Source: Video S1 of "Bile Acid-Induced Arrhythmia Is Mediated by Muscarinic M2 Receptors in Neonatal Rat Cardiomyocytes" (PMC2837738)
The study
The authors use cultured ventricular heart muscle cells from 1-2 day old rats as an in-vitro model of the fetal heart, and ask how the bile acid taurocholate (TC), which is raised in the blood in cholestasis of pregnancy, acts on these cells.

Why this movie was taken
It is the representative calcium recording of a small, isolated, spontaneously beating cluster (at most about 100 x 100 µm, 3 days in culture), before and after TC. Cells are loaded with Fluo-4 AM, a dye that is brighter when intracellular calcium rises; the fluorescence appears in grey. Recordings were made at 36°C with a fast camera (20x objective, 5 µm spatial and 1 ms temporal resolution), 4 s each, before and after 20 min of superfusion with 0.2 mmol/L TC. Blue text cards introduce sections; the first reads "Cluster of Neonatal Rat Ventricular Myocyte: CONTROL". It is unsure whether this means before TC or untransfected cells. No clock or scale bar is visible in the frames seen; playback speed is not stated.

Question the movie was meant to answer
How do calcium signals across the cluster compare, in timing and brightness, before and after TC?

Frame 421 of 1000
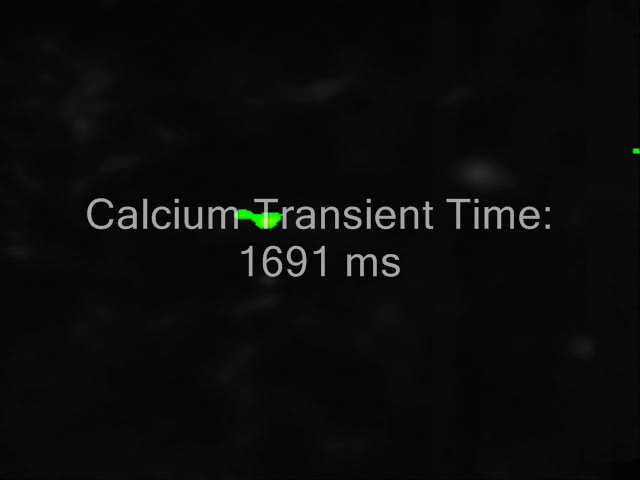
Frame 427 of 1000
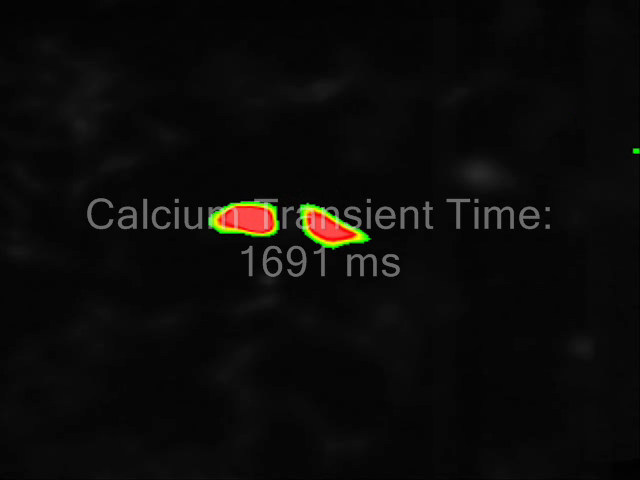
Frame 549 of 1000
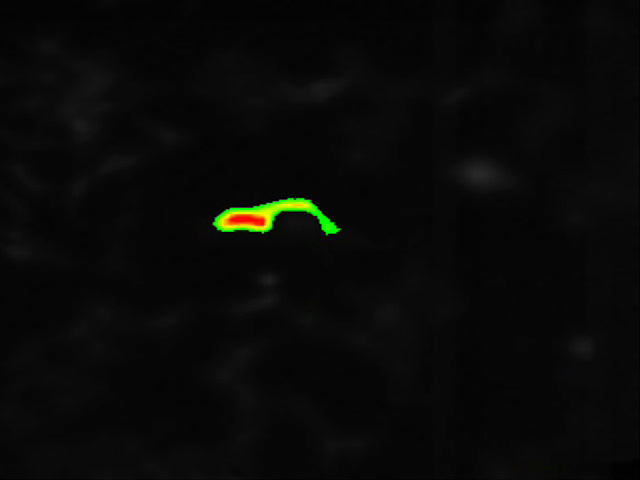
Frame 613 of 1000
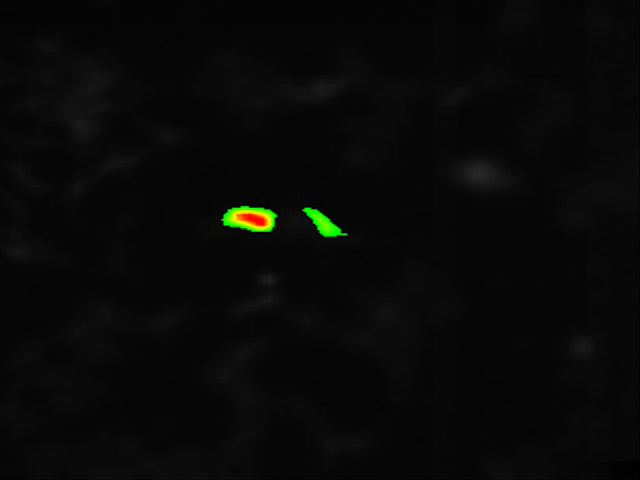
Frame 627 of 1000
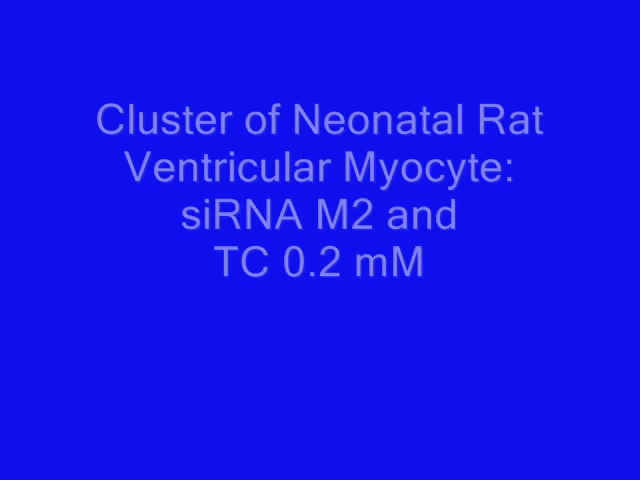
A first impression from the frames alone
Possible slow calcium wave from the first group to the second during the plateau. Seen: at 534 the first group reaches further toward the gap than at 506 or 549. The strand is joined to it from about 543, breaks from the first group by 567, and the near end of the second group peaks at 577-583. The order is first group, strand, second group, over about 45 frames. Established: electrical conduction across such a distance would be far faster, whereas release-driven calcium waves are slow. Inference: an overloaded reticulum may pass a regenerative wave along the strand and cause the local re-rise. At 562 the strand breaks near the second group, which counts against simple continuous travel.

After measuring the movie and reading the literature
Calcium patch moves back and forth, cause unknown
In one recording of bile-acid-treated heart cells, a bright patch passes along a strand between two cell groups, but only two of its four passes go in the direction proposed, and the movie cannot tell separate local calcium rises from movement of the cells or a travelling wave.

What cannot be decided comes first. The movie stores only a coloured overlay above a cut-off on a frozen grey picture, for one cluster and one recording after taurocholate. Cell movement, true speed and the effect of blockers cannot be tested.

The first reader saw brightness pass from one cell group, along a curved strand, to a second group, and proposed a slow calcium wave. A kymograph along the arc confirms the basic order: the near end of the first group peaks at frame 539, the strand lights by 547, and the second group's near end brightens at 553 and again at 577-581. The levels truly rise, so uneven crossing of the cut-off during a smooth decline is not enough.

The direction is mixed. Of four passes along the strand, two go from the first group to the second and two go back, including the first lighting at 445-463; the reversal near 555-561 survives both cut-offs tried. Of three re-brightenings of the second group, the strongest, at 525, comes while the strand is dark. The two near ends alternate with a correlation near -0.8, and each end rises as a block. A one-way wave that triggers the second group is therefore not established.

I had favoured bending of the contracting cluster, because the strand's centre shifts sideways as it lights. A direct test went against making that the leading claim: with three parameters per frame, one moving template explains 36% of the variance for the whole object and three fixed patterns 79%; for the strand and second group the figures are 60% and 76%. The shift also follows brightness only weakly (-0.40), and the paper's contractions are vertical and under 0.5 µm at this dose. Yet the fixed patterns fail to reproduce the shift, so neither simple account is complete, and a travelling hump or local bending remains possible.

My ranking is local, differently timed calcium rises in loosely coupled parts (about 45%), movement and display effects (30%), a travelling wave (20%). All three causes are inference.

The paper already reports lost synchrony after taurocholate, citing this movie, but its figures give single traces without a spatial map. Slow spread of calcium between cultured rat heart cells is known in another setting. What is left as new is a back-and-forth order along one strand in one cluster. I score it low. Raw fluorescence with motion tracking, or a repeat with contraction blocked, would decide.

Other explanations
A. Contraction, bending or focus change plus smoothing and a hard cut-off: about 30%. For: sideways shift of 5-10 display px that fixed patterns miss; steady summed level until 583; single-wavelength dye, no contraction blocker found in the text. Against: moving-template fit is worse; first group's left edge stays at 50-52 for 515-547; shift tracks level weakly, -0.40; published displacement at 0.2 mM TC is vertical and under 0.5 µm, too small in itself.
B. Slow travelling calcium wave, first group to second: about 20%. For: ordered delays in 2 of 4 passes (539 -> 547 -> 553; 561 -> 571 -> 581). Fixed patterns also leave 13-21% unexplained with 3-4 patterns. Against: 2 of 4 passes run backwards; 1 of 3 second-group flares has no lit strand before it; each end rises as a block. Drug, gap-junction and calibrated speed tests cannot be run. Frame interval is undefined, so no speed is given.
C. Uniform decline crossing the cut-off unevenly, as sole cause: under 5%; levels rise (s=70 0 to 2.6, s=100 0 to 2.0, s=120 0 to 2.8).
D. Whole-field shake or lamp flicker: under 5%; ends are antiphase, far-left edge steady.

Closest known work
PMC2837738 (opened): nearest. Same movie; reports lost synchrony after TC. Left as new: only the order and reversal of brightening along one strand in one cluster.
PMC7771078 (opened, passages): Fluo-4 calcium spread between cultured embryonic rat heart cells at 4-9 µm/s after laser killing of a cell; slow spread between cells is known, but injury-triggered and radial.
PMC6062622 (opened, passages): diastolic calcium release synchronised across myocytes in rat trabeculae; intact muscle, other triggers.
PMC5608194 (opened, passages): TC slows electrical conduction by 38.9% in neonatal rat hearts; whole heart, voltage, 400 µM.
PMC6224482 (opened, passages): motion artefacts of 1-10 px in 100x100 optical maps; supports rival A in general only.
PMC9221049, PMC6004038, PMC4829862, PMC10952556: abstract openings only.

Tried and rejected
Movement as the leading cause: demoted after the moving-template test came out worse than fixed patterns; bending not modelled, so not excluded. Fixed patterns as a full account: they miss the sideways shift. Uneven cut-off alone: rejected. Rigid shake: rejected. Native pixel size: failed, only 8- and 4-px compression periods found. Motion from the grey layer: impossible, it is static. Fixed-source ridge simulation: smooth drift only with broad sources (width 10-14 px). Time calibration: the card value (1691 ms) is not defined well enough, so earlier speed guesses are withdrawn.

